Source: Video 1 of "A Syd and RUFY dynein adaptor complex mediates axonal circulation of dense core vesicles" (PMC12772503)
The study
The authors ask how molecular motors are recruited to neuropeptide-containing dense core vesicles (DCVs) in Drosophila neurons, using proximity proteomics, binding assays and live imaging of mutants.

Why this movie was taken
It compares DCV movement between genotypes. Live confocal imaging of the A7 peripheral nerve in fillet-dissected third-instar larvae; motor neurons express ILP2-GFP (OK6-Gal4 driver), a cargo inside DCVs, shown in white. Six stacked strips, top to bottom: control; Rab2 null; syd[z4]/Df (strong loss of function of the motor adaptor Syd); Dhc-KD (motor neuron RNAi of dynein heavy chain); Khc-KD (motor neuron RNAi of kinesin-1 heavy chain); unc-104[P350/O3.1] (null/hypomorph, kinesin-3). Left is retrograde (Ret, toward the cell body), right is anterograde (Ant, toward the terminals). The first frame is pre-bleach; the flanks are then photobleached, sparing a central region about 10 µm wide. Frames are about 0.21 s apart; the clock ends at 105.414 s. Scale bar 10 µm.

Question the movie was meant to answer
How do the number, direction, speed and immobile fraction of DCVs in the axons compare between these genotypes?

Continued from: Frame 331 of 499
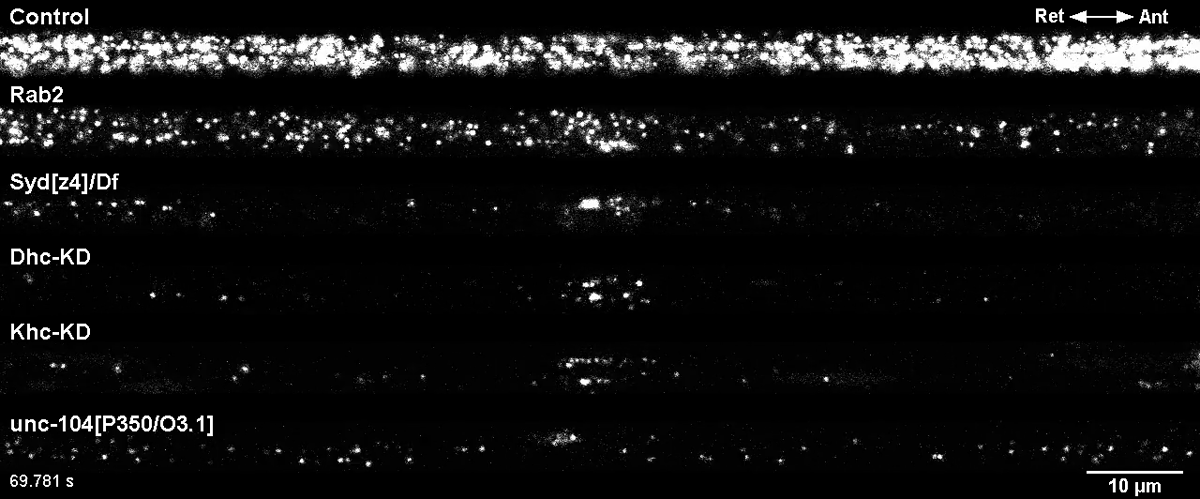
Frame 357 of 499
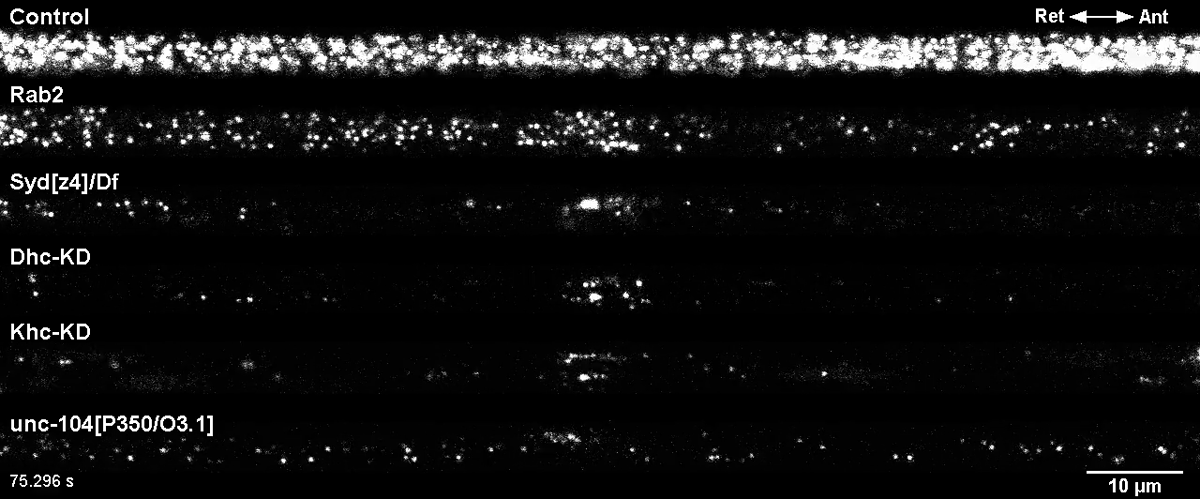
Motor engagement remains a property of the single vesicle, and dynein still engages some DCVs in two of the mutants. In Khc-KD, a vesicle beyond the spared segment that had been running forward backs up about 5 µm toward the soma at roughly 1 µm/s, then turns forward again. In the Syd mutant, a dim DCV leaves the spared segment toward the soma at about 1.2 µm/s, so retrograde runs are rare there rather than abolished.

Another dim Syd mutant DCV overtakes a brighter one anterogradely at about 1.75 µm/s while the brighter one barely moves, so a passing vesicle need not trigger a stalled one. Behind them, a larger, hollow-looking punctum advances at about 1.1 µm/s.

In Dhc-KD, a DCV parked near the soma-side edge hardly moves, while a newcomer enters beside it and passes at about 1.8; no vesicle runs back toward the soma. A dim one runs up behind another at about 1.6; the spared cluster holds.

Another Khc-KD vesicle sustains about 1.3 µm/s anterogradely past parked DCVs. An unc-104 vesicle moves retrogradely at about 0.8 from the terminal side. Rab2 null vesicles bunch at the soma-facing edge of the spared segment. Control axons are now filled end to end, and this traffic hides the row along the axon edge.

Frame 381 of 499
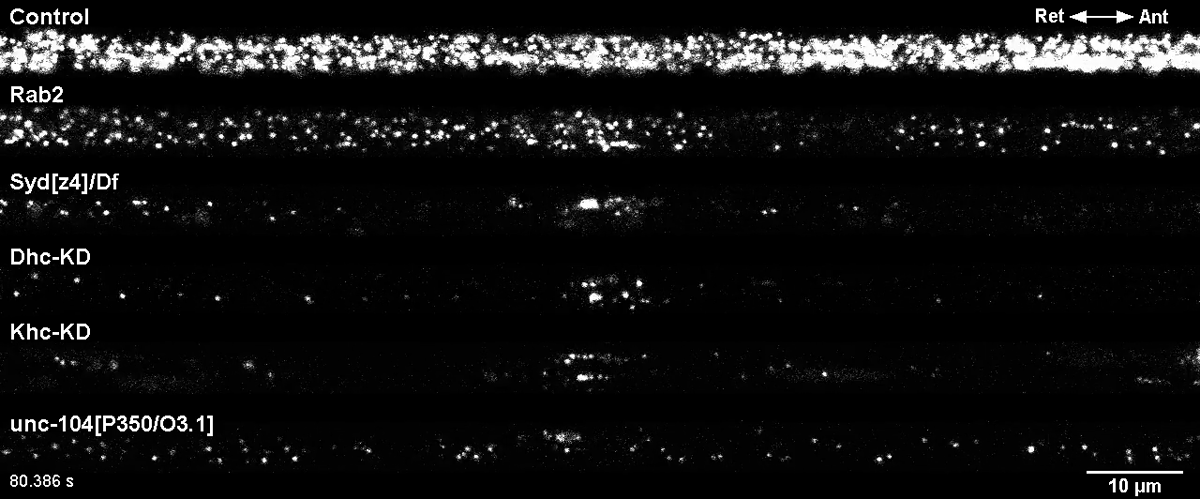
Even with dynein depleted, motor activity ranges from sustained runs to complete stalls among DCVs that share one stretch of nerve. In Dhc-KD, one vesicle near the soma side runs anterogradely at a steady 1.8 µm/s. A newcomer enters behind it, travels under 2 µm and then stays put for about 2.5 s. In an overlapping pair, one leaves at about 0.9 µm/s while its partner stays, and a vesicle that had been parked advances about 1.5 µm before pausing again. The spared cluster is still static, so short engagements do not mobilize that pool.

Syd mutant DCVs mostly sit parked in a row while one advances at about 1.1 µm/s, and the dim one that left the spared segment keeps running toward the soma. The hollow-looking punctum slows near the spared segment.

A Khc-KD vesicle on the soma side reverses, backing up more than 2 µm before it pauses; the bright punctum parked in the swelling does not move. Rab2 null vesicles keep arriving from the soma. Their retrograde stream from the terminals, at about 0.5–1.8 µm/s, has not yet filled the stretch just beyond the spared pool, which stays nearly empty. Control axons remain full, so individual DCVs cannot be followed.

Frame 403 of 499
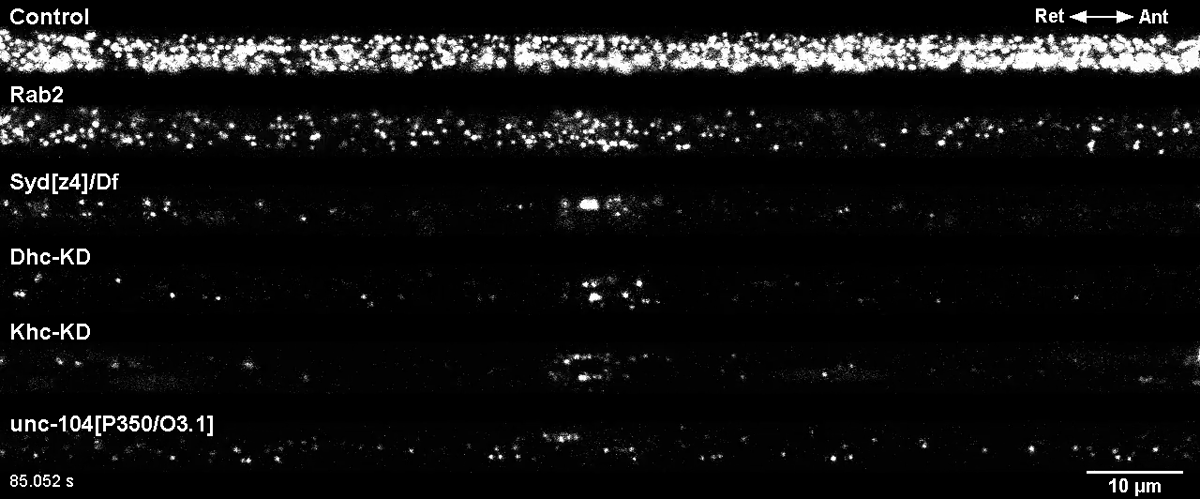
DCV motors keep engaging and letting go one vesicle at a time, and this stretch shows starts from rest. One Syd mutant DCV sits still for about 1.5 s, then runs anterogradely at roughly 1 µm/s while neighbours in the parked row barely shift. Another advances throughout at about 1.1, and a third slows as it draws level with the row.

In Dhc-KD, one vesicle keeps about 1.3 µm/s. Another moves fast, drops to roughly 0.6–0.9, then speeds up again, and a bright one stays parked as a dim one closes on it from behind. Slowing without stopping suggests the engaged kinesin team varies during a run. The spared cluster remains static.

One Khc-KD DCV appears to leave a pause at about 1.1 µm/s, probably on kinesin-3, while the bright punctum beyond the spared segment stays put. unc-104 vesicles still move both ways, slightly under 1 µm/s. The Rab2 null terminal-side gap remains sparse, and control axons remain full.

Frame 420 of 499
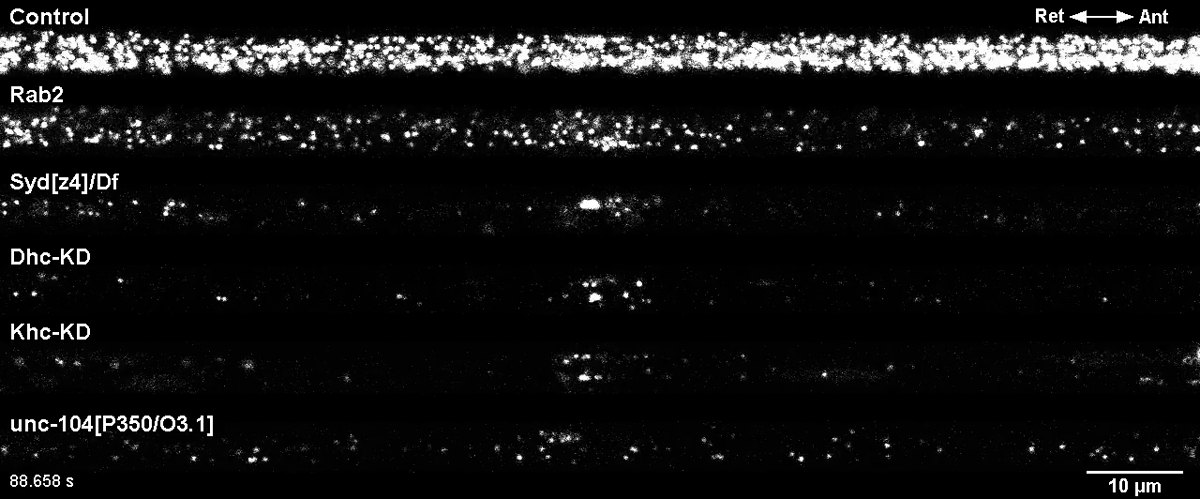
DCVs lacking normal motor support share the same stretches of nerve yet behave very differently. In Dhc-KD, a dim vesicle reaches a parked bright one, merges with its signal for about a second, then emerges beyond it at nearly 2 µm/s. A second vesicle closes on the parked one, slowing from about 2 to 1 µm/s. Nearer the soma, one of a pair creeps 1.5 µm forward and stops while its partner stays. The spared cluster remains immobile.

In the Syd mutant, two vesicles side by side beyond the spared segment draw apart at roughly 1.1 and 1.5 µm/s, while a soma-side group bunches and advances at only about 0.5. This again favours poor sustained engagement over a slow motor.

A Khc-KD vesicle holds about 1.2 µm/s anterogradely, while the bright punctum stays parked. An unc-104 DCV also remains fixed. In Rab2 nulls, a few more vesicles occupy the terminal-side gap, probably anterograde exits. Control axons remain too full for tracking.

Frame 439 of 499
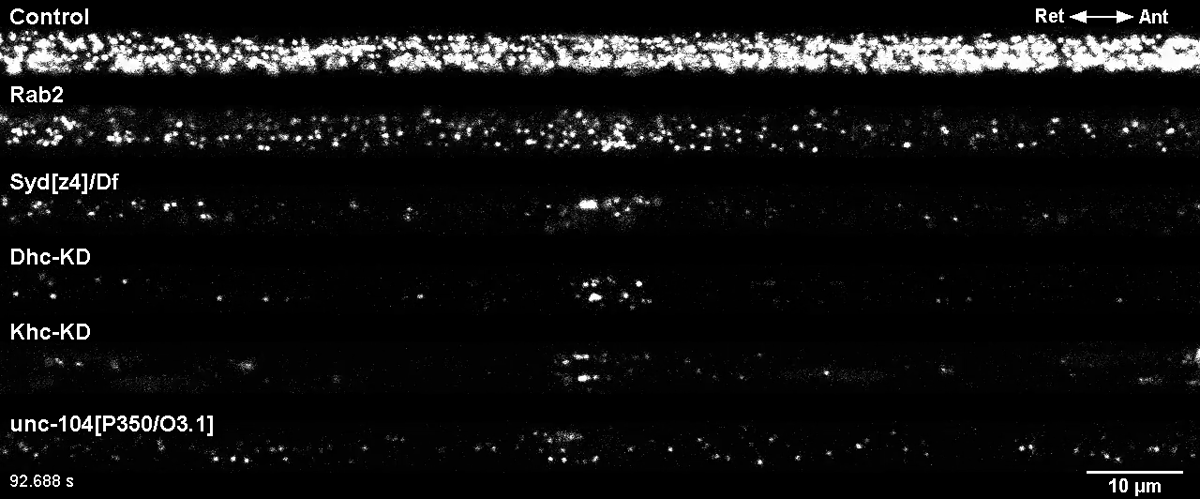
In Syd mutant axons, two DCVs in the parked soma-side group restart late. Both stay still for about 2 s, then one runs anterogradely at roughly 1.7 µm/s and its neighbour at about 0.9, while the vesicles just behind barely move. The faster one nears control speed almost at once, so a vesicle with little Syd can hold usable motors while parked. A large DCV, probably the hollow-looking one that had run into the immobile spared clump, emerges on its terminal side, so the clump does not hold every arrival.

In Dhc-KD, the newcomer that was closing on the bright parked DCV has evidently passed it and leaves at a steady 1.1 µm/s or so; the parked one does not shift. Closer to the soma, a stopped vesicle resumes with a pause between bursts, and another only begins to creep after almost 3 s. The spared cluster stays static.

One Khc-KD DCV edges forward, then backs up almost 3 µm toward the soma at about 0.9 µm/s, another sign that dynein can take over. Rab2 null vesicles still run anterogradely, a pair at about 1.3 µm/s. Control axons remain full.

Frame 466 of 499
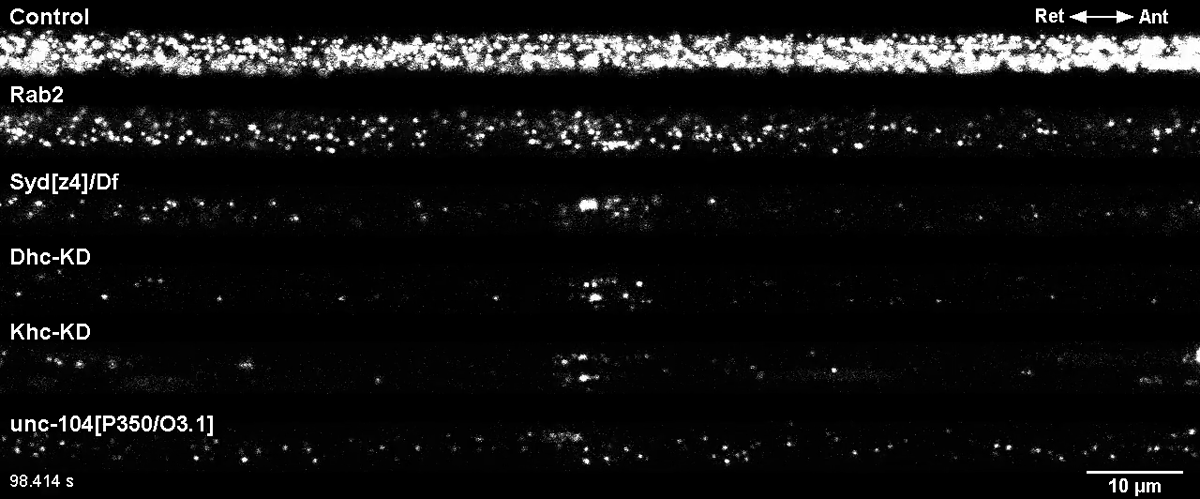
Two Dhc-KD vesicles now travel as a pair. A DCV that was almost still begins moving as a dim newcomer closes to about 1 µm behind it, and both then advance at roughly 0.9 µm/s with constant spacing. A third gains on them at about 1.6. Parked DCVs nearby hold position, so the nerve itself is not shifting. The pair may be physically linked or share a microtubule, but chance remains possible, since the earlier Syd match dissolved. Another vesicle nearer the soma accelerates from roughly 0.7 to 1.2 µm/s, while the spared cluster stays static.

A Syd mutant DCV exits the spared segment anterogradely at about 1.3 µm/s, although the bright clump there remains. Closer to the soma, another accelerates and averages 1.6 while an adjacent group barely moves, again favouring uneven motor engagement.

Khc-KD vesicles run forward at about 0.7 and 1.4 µm/s; the bright punctum edges ahead less than 1 µm and stops. Rab2 null vesicles further populate the terminal-side gap. Control axons remain full.

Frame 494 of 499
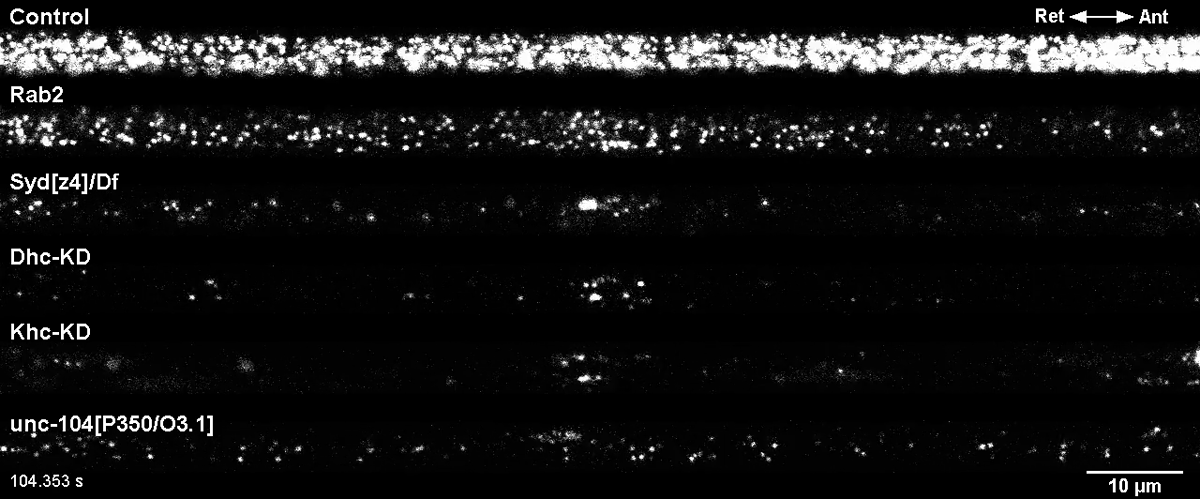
Engaged motors still carry individual DCVs forward while neighbours stay parked. In Dhc-KD, the two vesicles paired earlier and the third gaining on them converge within about 2 s, then advance together at roughly 1.1 µm/s. Their spacing was not fixed, but the shared pace keeps a common track or physical link possible. Beside them, a bright DCV averages about 1.5 µm/s, slowing briefly to 1.0, as it nears a vesicle that never moves. The spared cluster remains static.

A Syd mutant DCV beyond the spared segment runs at about 1.4 µm/s, nearly stops for 2 s, then resumes near 1.3: brief disengagement with little lasting loss of speed. One Khc-KD vesicle sustains 1.3 anterogradely, probably on kinesin-3.

Overall, control traffic refilled both flanks. Rab2 loss cut retrograde more than anterograde runs, with a clump still in the spared segment. Syd, Dhc and Khc losses left few moving vesicles and many stalled: Dhc-KD traffic was anterograde only, whereas Syd and Khc-KD axons kept an occasional retrograde run or reversal. unc-104 kept substantial but often slower traffic both ways.

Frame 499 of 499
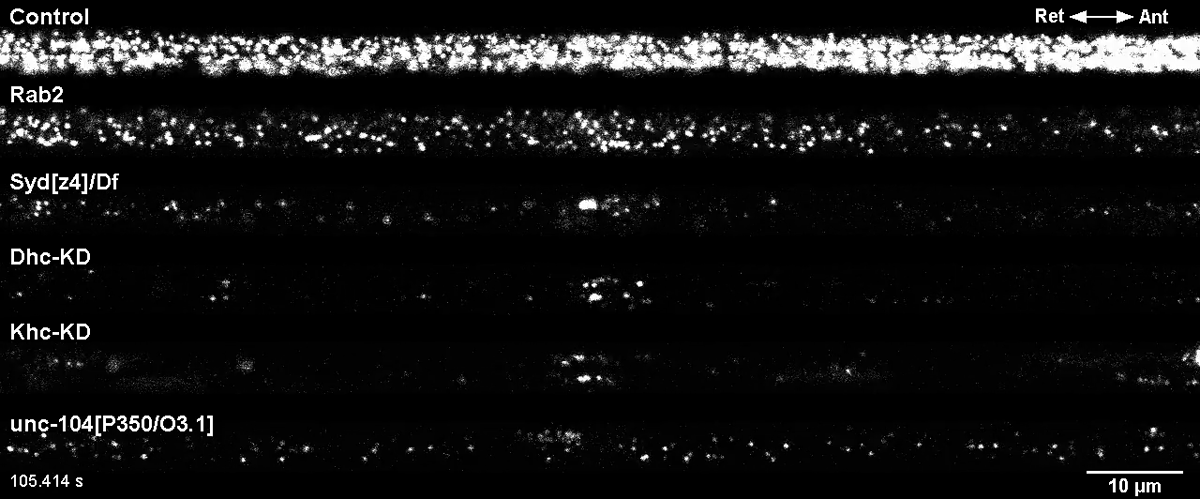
Engaged kinesins keep carrying individual DCVs forward, and this last second leaves the genotype comparison unchanged. In Dhc-KD, the converged group speeds up to about 1.4 µm/s and the bright vesicle alongside reaches nearly 2, so anterograde motors can reach control-like speed with dynein depleted, while the spared cluster stays fixed.

One Syd mutant DCV runs at about 1.5 µm/s, and another approaches the immobile clump at about 1.1. The one that had stopped and resumed slows to roughly 0.8, again suggesting uneven engagement. Two Khc-KD vesicles advance at about 0.8 and 1.1 µm/s past static spared rows, probably on kinesin-3. Rab2 null axons retain their immobile row among mobile vesicles.

Syd loss therefore resembles motor loss, with few and interrupted runs, whereas Rab2 loss spares more anterograde traffic. This is consistent with both helping DCVs recruit or activate motors, but the movie cannot show binding, and control axons are too crowded for a reliable immobile fraction by eye.

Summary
Motor neurons carry neuropeptide DCVs along microtubules, with kinesins pulling toward the terminals and dynein toward the soma. Bleaching both flanks at 0 s made ILP2-GFP vesicles that later entered them traceable. By about 12 s, control vesicles were leaving the spared segment both ways and refilling from both outer edges. The soma side was continuous by 42 s and the axons were full by about 75 s, though an early row stayed put until traffic hid it.

Rab2 null axons refilled mainly from the soma, with a thinner, slower retrograde stream from the terminals, while part of the spared pool remained. In Syd, Dhc-KD and Khc-KD axons, few vesicles ran, mostly anterogradely and with pauses, and spared clusters persisted to 105 s. Dhc-KD showed no retrograde run at all. Syd mutants kept a few dim ones (one left the spared segment at about 68 s), and Khc-KD vesicles reversed several times (about 56–62, 69–74, 77–80 and 90–93 s). unc-104 axons kept traffic both ways. Single mutant vesicles could reach 1–2 µm/s, and some stopped and restarted. Motor engagement therefore probably fails more often than stepping itself.

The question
Partly answered. Moving DCVs are most numerous and bidirectional in control (leaders about 1.5–2 µm/s anterograde, 1.4 retrograde). Counting anterograde vesicles that pass a line 25 µm inside the soma-side edge during the movie gives about 120 in Rab2 nulls, 17 in Syd, 18 in unc-104, 7 in Dhc-KD and 6 in Khc-KD. Retrograde vesicles passing 10 µm inside the terminal-side edge number at least 20 in Rab2 nulls, 13 in unc-104, a few dim ones in Syd and none in Dhc-KD. While moving, tracked vesicles run at a median of about 1.1–1.2 µm/s anterograde in Rab2, Syd, Dhc-KD and Khc-KD but 0.9 in unc-104; retrograde runs are about 0.8 in Rab2 and unc-104. The spared segment keeps 63–72% of its signal at 42 s in Rab2, Syd, Dhc-KD and Khc-KD but 46% in unc-104, suggesting larger immobile pools in the first four. Frames 59, 201 and 310 show direction and flux; frames 403 and 499 show what stays. Arrivals and imaging loss affect those percentages, tracking misses dim or crowded vesicles, control is too crowded to count, there is one nerve per genotype, and the movie cannot show motor recruitment.

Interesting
1. The Syd mutant's spared clump is about 10% brighter at 85–105 s than at 42 s and never disperses. DCVs may be captured there, or a local organelle may be gathering them. Yet a large DCV that ran into it at about 86 s seems to emerge beyond it 5–6 s later, so it does not hold every arrival. Confidence is low, because focus could change and identity across the clump is inferred. Photoconvertible cargo with z-stacks would show whether newcomers join, and lysosome and autophagosome markers would identify the clump.

2. A bright Khc-KD vesicle that reaches the bleached swelling beyond the spared segment stalls, backs up, re-enters and parks there for about 25 s, while dimmer vesicles cross the same stretch at about 1.2–1.5 µm/s, probably in other axons. The swelling's haze roughly doubles but stays far below its pre-bleach level. Swellings may trap cargo with little exchange. Confidence is moderate for slow refilling but low for trapping, which rests on one vesicle. Photoconverting part of a swelling would reveal mixing and escape, and electron microscopy its contents.

3. Some Rab2 null puncta are enlarged, yet several run at up to 1.8 µm/s, others stay parked, and one turns retrograde after running together with another. They could be fused, immature or clustered DCVs, and motor recruitment may vary among them. Confidence is moderate that they exist and move, low on identity. Correlative electron microscopy and dual imaging with motor or maturation markers could test this.

